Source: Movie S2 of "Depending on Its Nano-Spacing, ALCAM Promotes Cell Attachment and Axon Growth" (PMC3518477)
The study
The authors culture single cells from dorsal root ganglia of embryonic day 9 chick embryos on glass carrying the cell adhesion molecule ALCAM, and test how the spacing of ALCAM molecules affects axons, growth cones (the sensory tips of axons) and non-neuronal cells. On nanopatterns, the extracellular part of ALCAM is linked to regularly arranged gold nanodots at set distances; the glass between the dots is passivated with polyethylene glycol so that other proteins do not deposit there.

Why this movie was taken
It is one of a set of time-lapse examples on different substrates (54, 70 and 86 nm ALCAM patterns, and coated coverslips). This one shows a growth cone and the axon behind it on a 70 nm pattern, after 1 day in culture. Single panel, phase contrast, 63x objective, no fluorescent marker. One image every 10 s; 361 frames, about 1 h. No clock or scale bar is visible in the frames seen; scale not given.

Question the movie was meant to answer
How does a growth cone on this ALCAM spacing behave over time, in its movement, shape and protrusions?

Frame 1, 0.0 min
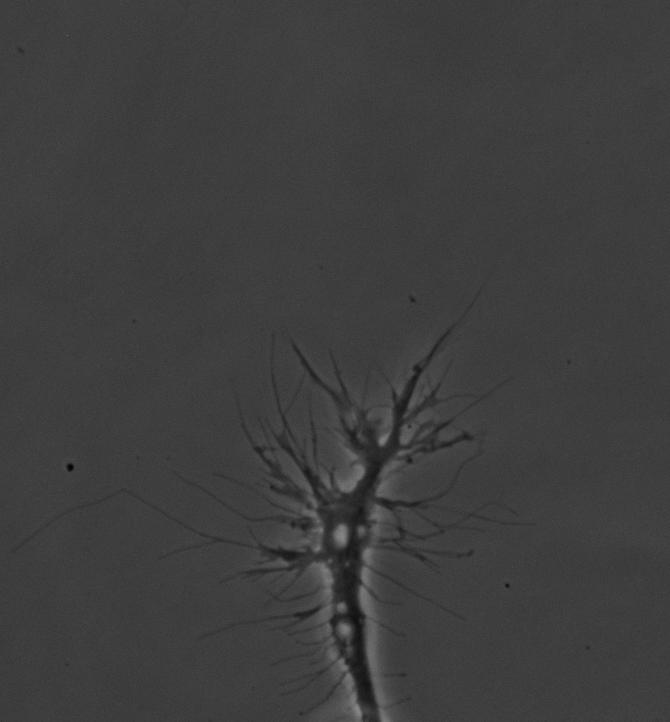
A sensory neuron from the dorsal root ganglion is exploring the ALCAM pattern with its growth cone, the motile tip that steers and extends the axon. Behind the tip, microtubules support the axon shaft and carry membrane and organelles forward. At the tip, actin polymerisation pushes out filopodia and thin veils, while myosin-driven retrograde flow pulls actin back. Adhesions can couple that flow to the substrate, turning it into traction. Here the neuron's own ALCAM probably binds the immobilised ALCAM homophilically, and the 70 nm spacing tests whether such sparse, regular contacts can sustain adhesion and advance on otherwise passivated glass.

At the start, the growth cone is highly filopodial and branched rather than a broad fan. Its core continues into a thick forward process with several arms, and only small webs of veil lie between the filopodial bases. Filopodia also line the distal axon, so protrusion is not confined to the tip. One very long lateral filopodium bends sharply midway, suggesting that it is held at a point on the substrate. Phase-bright rounded bodies in the neck and shaft are probably vacuoles or large endocytic compartments, though gaps in the cytoplasm could look similar. Whether the cone is advancing, stalled or retracting cannot be judged from one frame.

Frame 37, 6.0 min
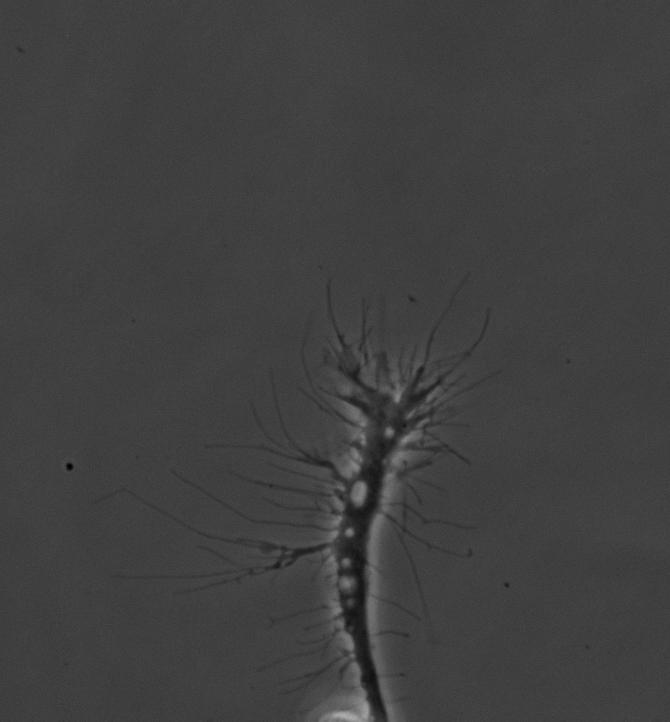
The growth cone is advancing by consolidation: its thick core moves into territory that was mostly protrusions, while the neck behind becomes smooth axon shaft. The arms on one flank of the neck thin and are largely drawn in between about 2 and 4 min. The long leading arm also shortens, replaced by a crown of shorter filopodia with small veils. The farthest filopodia reach hardly farther than before, so the core is catching up rather than the whole front moving.

The large vacuole-like bodies move forward, but not in step. The front one moves for about the first 3.5 min and then stops, while the rear one sets off about 2 min later and keeps coming, so the gap between them widens by about a third and then closes again. The base of the persistent side arm shifts much less. The axon's contents therefore move separately, probably along microtubules or with local cytoplasmic flow, rather than as one sliding column; independent movement also makes simple gaps in the cytoplasm less likely.

The long filopodium keeps its bend in place while its outer segment shortens, and another, on the opposite flank, keeps its hooked, bulb-like tip in place. These support point-like attachments, presumably to ALCAM, amid otherwise rapid filopodial turnover.

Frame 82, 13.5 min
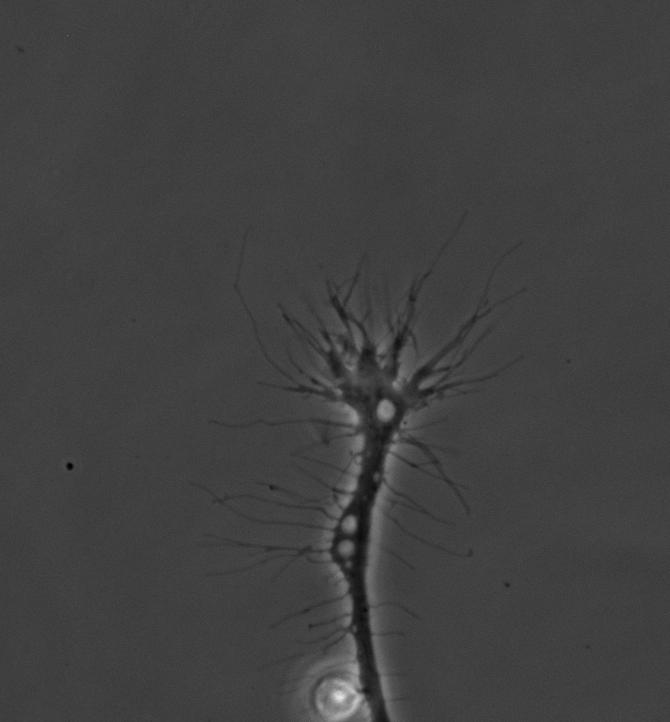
The growth cone now advances slowly while it puts more into spreading and probing. Its core moves forward in small steps, by little more than the width its bright body has at 13.5 min, while the forked front becomes a broad palm with a fan of stout, branched filopodia. The farthest of these pass the earlier front, so actin assembly is outpacing consolidation.

Along the axon, the branched side arm thins. Its long bent filopodium keeps its bend until about 9.5 min, then has withdrawn its outer segment to the bend by 10 min and shortens. The bulb-tipped filopodium on the other flank stays fixed, and on the side-arm flank a stout filopodium is pinned at a dark knot from about 8 min, so contacts on the 70 nm pattern differ in lifetime. A new bent filopodium ahead suggests another temporary anchor.

The vacuole-like bodies now move in opposite directions: from about 7.5 to 10 min the largest slips rearward and rounds up while those behind continue forward, until two large ones sit in a swelling at the side arm's base. Smaller bodies probably fused there. Another in the growth cone neck enlarges severalfold, perhaps by fusion with macropinosomes or by swelling.

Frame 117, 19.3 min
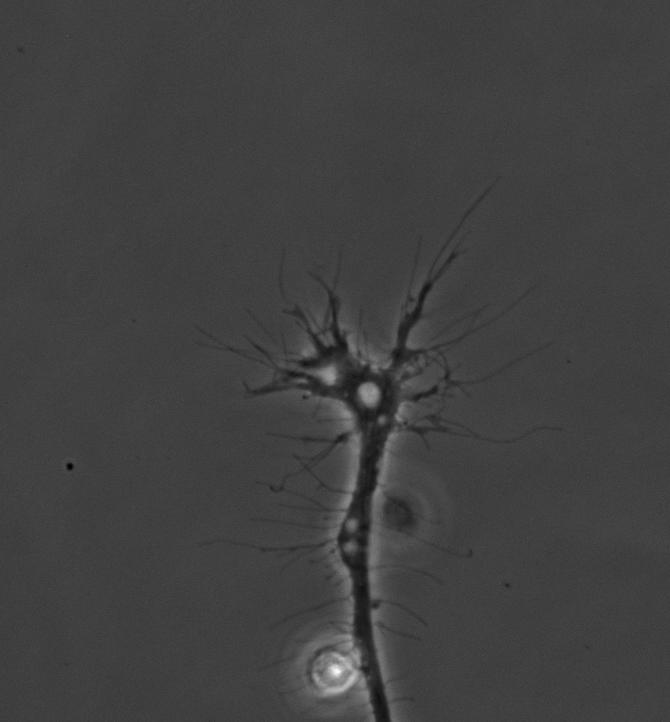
The growth cone is reshaping its broad palm into two groups of competing arms while its core is still creeping, by about one width of its large vacuole-like body, forward and away from the thicker arm. The middle of the fan is withdrawn, leaving a cleft. On one side of it a thick arm persists, sending a filopodium well beyond the earlier front by about 17 to 18 min before it shortens again. This probably reflects uneven adhesion: arms with enough ALCAM contacts resist actomyosin pulling, while the others retract.

The bent filopodium ahead straightens at about 15.7 min but keeps its tip in place until about 17.2 min, then disappears, so that anchor lasted minutes; the bulb-tipped one on the axon still holds. A new filopodium from the neck grows far sideways by 17 to 18 min, then becomes wavy, suggesting it is slack and poorly anchored. Several shaft filopodia shorten or vanish as protrusion concentrates at the tip.

The paired vacuole-like bodies stay in the side swelling but shrink, probably by losing fluid or membrane. A smaller one travels steadily forward to the growth cone, whose large body swells slightly; no fusion is visible.

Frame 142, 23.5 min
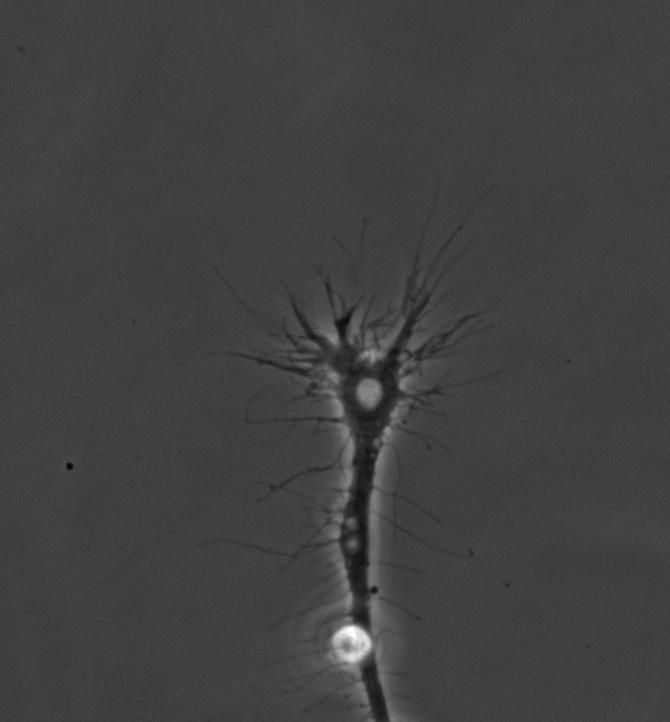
The growth cone is stalled but not quiet: it redistributes protrusion while its core, marked by the large vacuole-like body, stays in place and its farthest filopodia reach no farther. The thick persistent arm still stands, but the opposite group is pulled inward, and short filopodia refill the cleft. This weakens my idea of a lasting split into competing arms.

One flank protrusion lies along a rearward-slanting line by 20 min, extends, then shortens and ends bent at the neck. The wavy filopodium on the other flank is withdrawn, as expected if poorly anchored. The bulb-tipped shaft filopodium still holds, so contacts persist without producing advance; perhaps too few couple actin flow to the substrate here.

The neck tapers into a wedge, and the shaft swelling flattens late, probably as tension straightens the axon. The large body swells slightly further; a small neighbour disappears from view after about 22 min, but fusion is not resolved.

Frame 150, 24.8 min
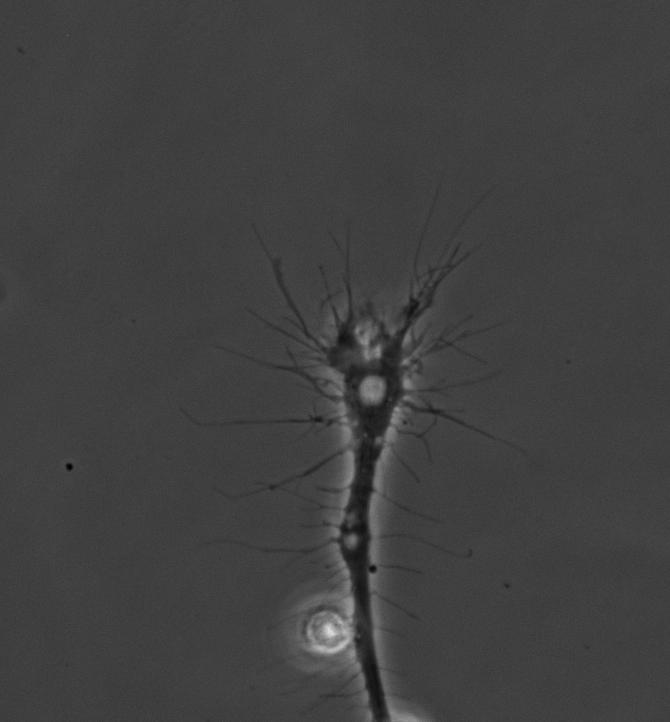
The growth cone remains stalled at its core, keeping its forward reach while it prunes protrusions on one side of the front and extends new ones from its flanks. The persistent arm still stands and thickens into a dark, branched knot. The opposite arms thin to separate filopodia, presumably as actomyosin pulls back poorly anchored ones. From about 24.3 min, membrane folds rise around the cleft and enclose bright spaces just ahead of the large vacuole-like body. They could be ruffles closing into macropinosomes, but halo between thick edges could look similar.

At the neck, one filopodium extends far sideways and another slants rearward on the opposite flank, so actin assembly remains vigorous without advance. The last slack filopodium beside the shaft disappears by about 24.2 min.

The shaft swelling becomes angular again at the base of a long lateral filopodium, suggesting that this anchor pulls on the axon edge. The flattening I attributed to straightening tension was therefore not lasting. The bulb-tipped filopodium still holds.

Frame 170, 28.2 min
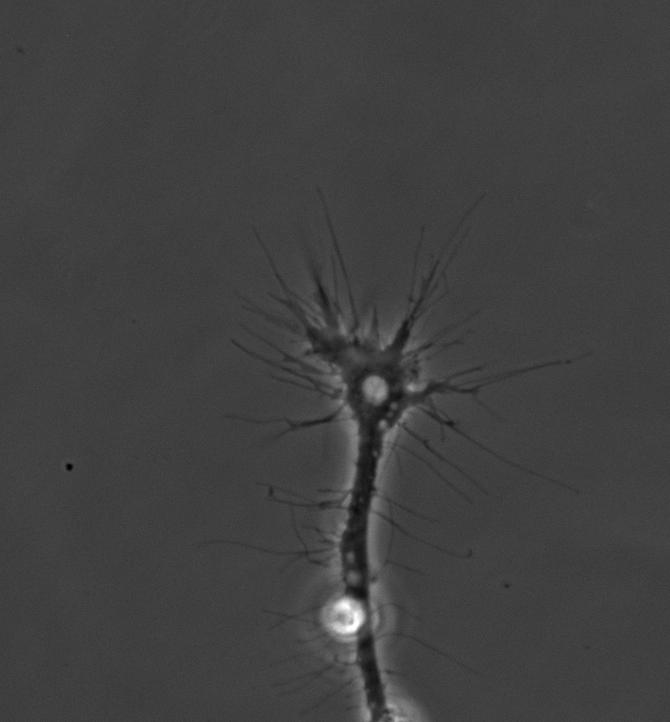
The growth cone is still stalled at its core, but it is widening across its direction of travel. The large vacuole-like body hardly moves and the farthest filopodia reach no farther. The persistent arm loses its dark knot and slims, while the opposite side thickens into a short, web-like lobe with many filopodia. Protrusive advantage is therefore shifting between arms, and the earlier dominance was temporary. The bright spaces in the cleft give way to dark, thin web without visibly adding to the large body, which weakens my macropinosome reading.

On the flank beside the slimming arm, neck filopodia bend and sweep sideways, and from about 26.5 min a stout side arm extends well outward. Small phase-bright bodies line up at its base, perhaps vesicles delivered to or retrieved from this new site.

In the shaft, the paired bodies slip rearward, mostly by 26.5 min, and the swelling flattens. The old bulb-tipped filopodium holds. On the opposite flank, the filopodium pinned at a dark knot since about 8 min had grown beyond it and now shortens back to that knot, leaving a second stationary bulb; this supports a durable point contact there too.

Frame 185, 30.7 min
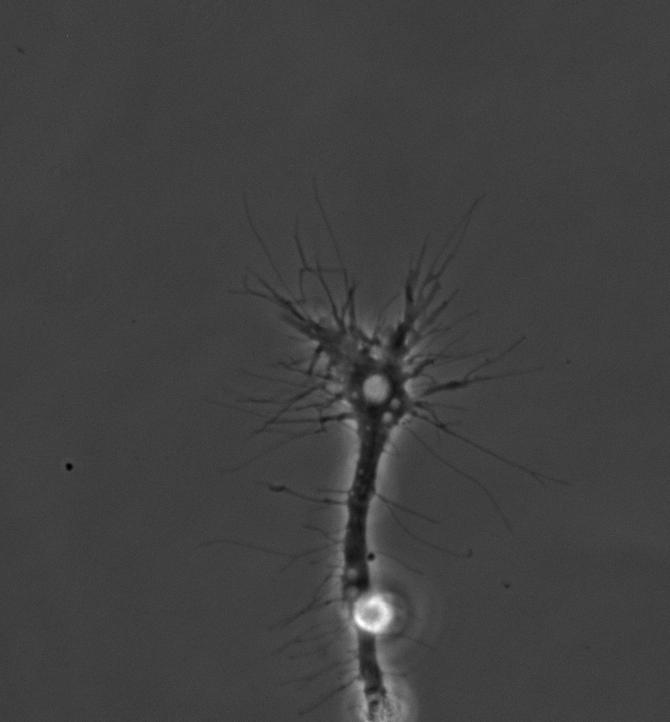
The growth cone is still stalled at its core, but protrusion shifts from the flank side arm toward the front. The large vacuole-like body hardly moves, while the lobe opposite the former leading arm extends into a stout, branched arm by about 29.8 min and its longest filopodia pass the previous reach. Several of its filopodia are sharply kinked by 30.7 min, probably because retrograde pulling or lateral contact buckles them between attached points.

The stout side arm shortens and thins, so that site was not consolidated. The small bodies at its base become fewer, larger spheres, consistent with retrieved membrane fusing, though swelling is possible. A bright round body again appears in the cleft; macropinocytosis stays plausible but unproven.

In the shaft, the paired bodies slip further rearward. The older bulb-tipped filopodium holds; the second bulb slims to a thin tip and then thickens to a knot again at the same spot, so its contact probably persists while its membrane or cytoplasm redistributes. The bright sphere crosses the shaft without deflecting it, so it is probably loosely attached and separate from the axon.

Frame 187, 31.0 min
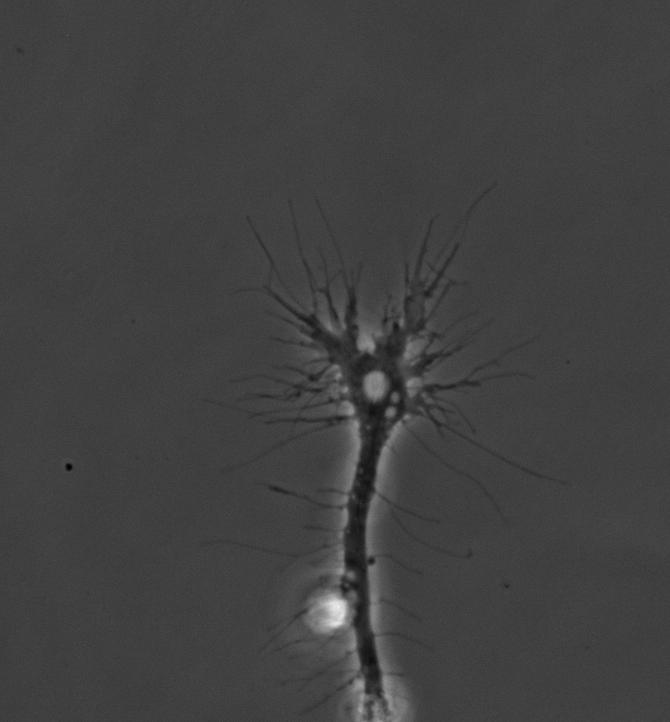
The growth cone remains stalled, and over these 20 seconds it mainly relaxes and trades length between filopodia. On the recently extended arm, the sharply kinked filopodia straighten in sequence, while its two longest draw back slightly. The kinks were therefore elastic or transient, probably released when a lateral contact slipped or retraction took up slack. Across the cleft, the longest filopodium extends by a similar small amount, and a little web fills in between filopodial bases, so actin assembly still continues on both arms without moving the core.

The round bright body in the cleft loses its separate outline and becomes part of an open bright gap between the arms. This further weakens macropinocytosis there, favouring halo between thick edges or a fold that reopened.

The knot on the second shaft filopodium spreads into a tapered dark tip in nearly the same place, while the older bulb holds. The sphere clears the shaft, leaving the axon straight and nearby filopodia in place, which supports its being separate.

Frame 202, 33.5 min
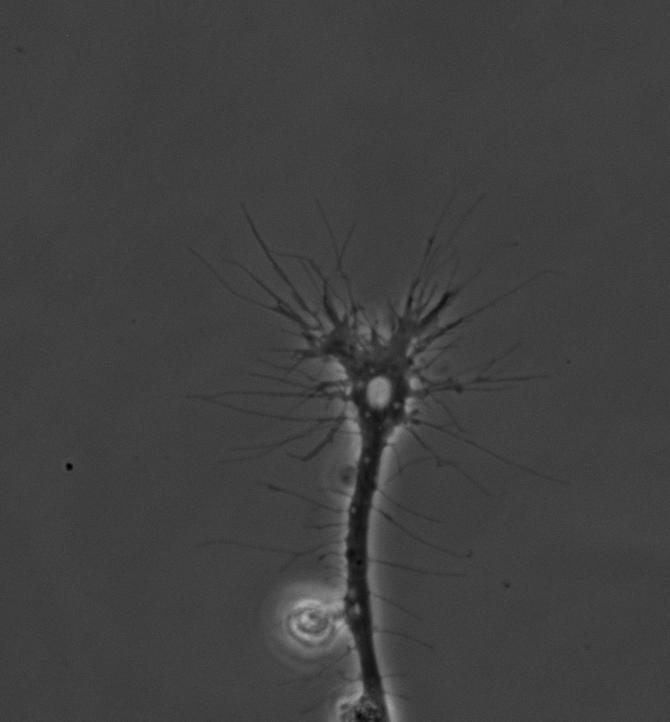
The growth cone stays stalled, and its core even slips back slightly, while it dismantles both forward arms and redistributes them as a broader fan. The stout arm near the slender kinked filopodia first draws back into a dark, bent knot by about 32.3 min, then sends out long filopodia at a wider angle. The opposite arm then breaks up into separate, splayed filopodia, and short protrusions and web partly refill the cleft. Retraction probably gathers actin and membrane near the arm bases, from which assembly restarts, so neither arm was stable enough to pull the core forward.

Anchoring remains uneven. A long filopodium slanting rearward from the neck keeps its tip in place, as does the old bulb-tipped one, while its curved neighbour sweeps, shortens and kinks. One shaft filopodium lengthens by about 32.3 min, so protrusion behind the tip continues.

The small vacuole-like bodies beside the large one shrink or disappear without visibly enlarging it, favouring fluid loss or small-scale membrane recycling over fusion. The paired shaft bodies slip further rearward. The sphere hovers beside the shaft, so a loose tether is possible.

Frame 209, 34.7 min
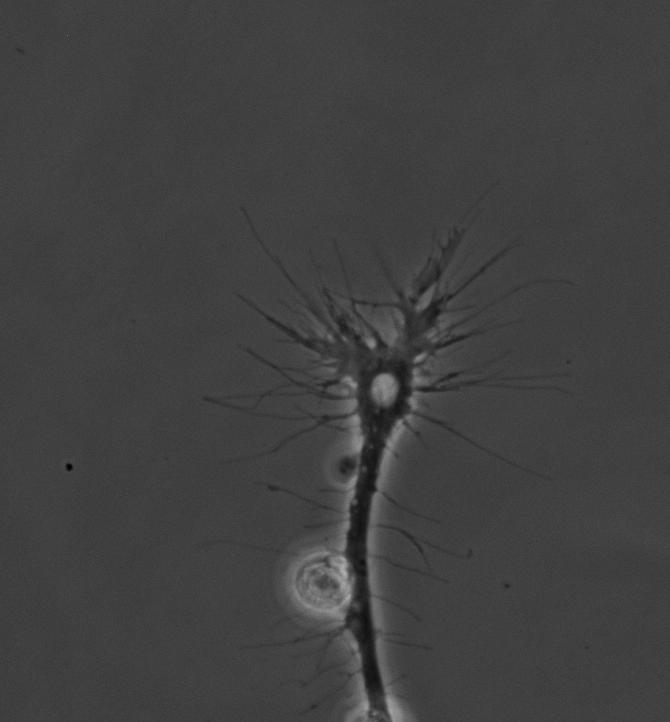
The growth cone is again concentrating protrusion in one forward arm while its core stays stalled. From about 34.0 min, the arm on the side of the rearward-slanting neck filopodium grows into a narrow, serrated blade with short filopodia along its edge. Actin is probably building thin web between existing bundles, filling in along a filopodium rather than spreading a broad lamellipodium. On the opposite side, the longest filopodium extends until about 34.0 min and then returns to its starting reach. A filopodium now crosses the cleft toward the growing arm, but the large vacuole-like body hardly moves, so there is no sign yet of consolidation.

Behind the front, the curved neck filopodium and a stubby one on the other flank are withdrawn. The older of the two bulb-tipped shaft filopodia, whose tip is hooked, keeps that tip in place while a dark thickening kinks along its length and a curved strand appears beside it, consistent with a point anchor under changing tension.

The sphere moves forward beside the shaft without deflecting it. Any tether is therefore loose.

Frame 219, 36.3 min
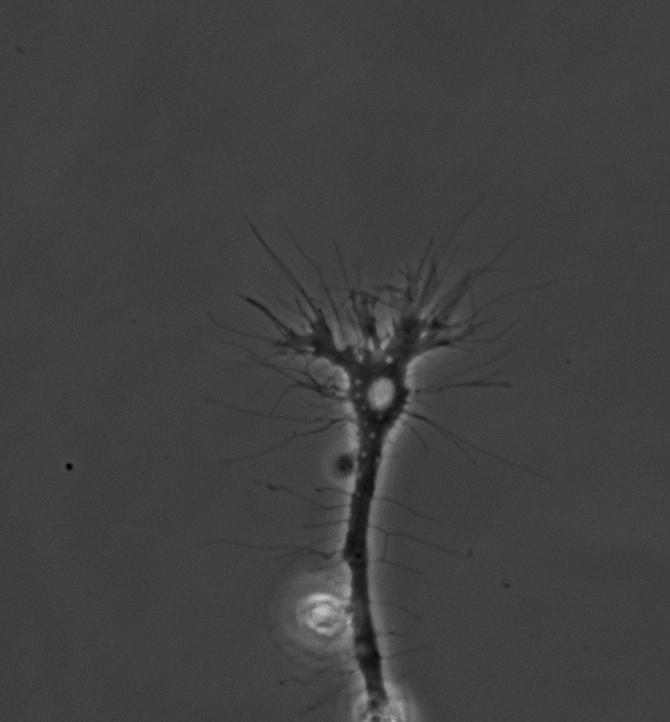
The growth cone gives up its single leading arm and spreads into a symmetrical Y, with its core still stalled. The serrated blade collapses by about 35.0 min into a shorter, knotted arm, so my suggestion of web stabilising it was short-lived. By 36.3 min two thick lateral arms splay from the core, with looped filopodia and web between them. Cytoplasm has probably moved into both arms while actomyosin contraction clears the flanks below, which are now smoother and concave. The opposing arms may pull against each other. The large vacuole-like body slips back only slightly; small bright bodies, probably vesicles, appear ahead of it, with no fusion visible.

On the flank beside the collapsed blade, long neck filopodia shorten, but the rearward-slanting one keeps its tip. On the shaft, the hooked filopodium and the second, bulb-tipped one on the opposite flank also hold, while the curved strand becomes a slender bridge between neighbouring filopodia, probably through lateral contact.

The sphere drifts rearward and changes focus, supporting loose attachment.

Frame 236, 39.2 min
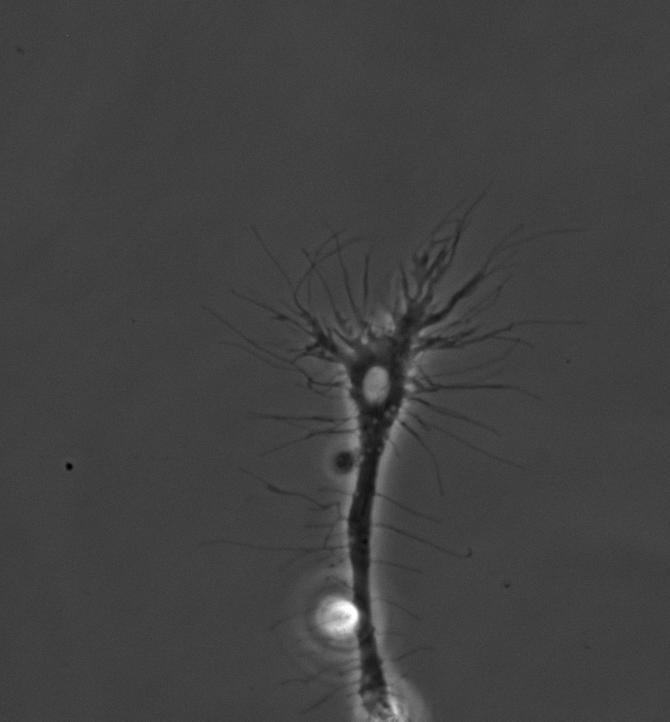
The growth cone breaks the symmetry of its Y. By 39.2 min the arm on the hooked-filopodium side runs forward as a branched, serrated process, while the opposite arm thins to splayed, arched filopodia. Cytoplasm and actin assembly are probably shifting into the arm with better-coupled contacts, though earlier leading arms collapsed within minutes. The core finally edges forward: the large vacuole-like body lengthens and advances by about a third of its length, mostly after 38.2 min. This could be a first sign of renewed traction, or simply recovery from the earlier slip.

The flanks did not stay cleared. From 37.3 min several filopodia fan out from the neck below the favoured arm, and on the other side a stout one sweeps rearward, then is withdrawn by 38.7 min. Actin assembly is thus quickly re-initiated there.

On the shaft, the bridge is lost by about 36.8 min, so it was a passing contact. The hook still holds, and the bulb-tipped filopodium grows a thin tip beyond its bulb, showing that a held point need not end extension.

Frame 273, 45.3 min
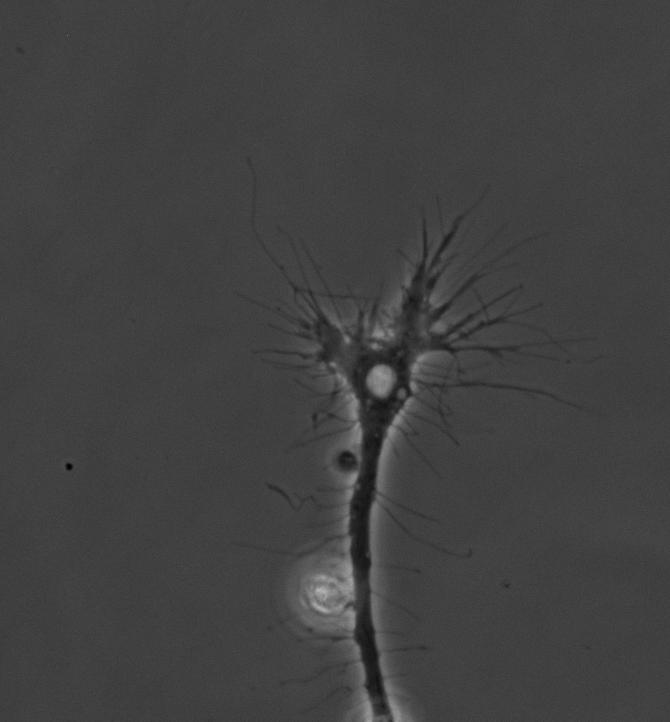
The growth cone's core holds the step it gained near 39 min but goes no farther. The large vacuole-like body shifts back and forth by a small fraction of its length and ends rounder, slightly ahead of where it lay before the earlier slip. This was therefore more than recovery, but traction did not continue to pull the core on. The favoured arm thickens, and its filopodia reach farther only briefly, near 40.8 and 44.3 min. The opposite arm rebuilds a web-like base and by 45.3 min sends one filopodium well past the old front. Support is again shared between two arms, with filopodial actin assembly far outrunning consolidation.

From about 41 min, small vacuole-like bodies in the neck move forward toward the large one, probably by microtubule-based transport. Fewer are visible by 45.3 min, but no fusion is resolved.

On the shaft, the bulb-tipped filopodium loses its thin extension and buckles into a zigzag while its bulb stays put, suggesting a surviving anchor under slack. The hook also holds, but its filopodium's base shifts forward to a neighbour's, probably by lateral zippering. The lowest bright bodies leave the field rearward.

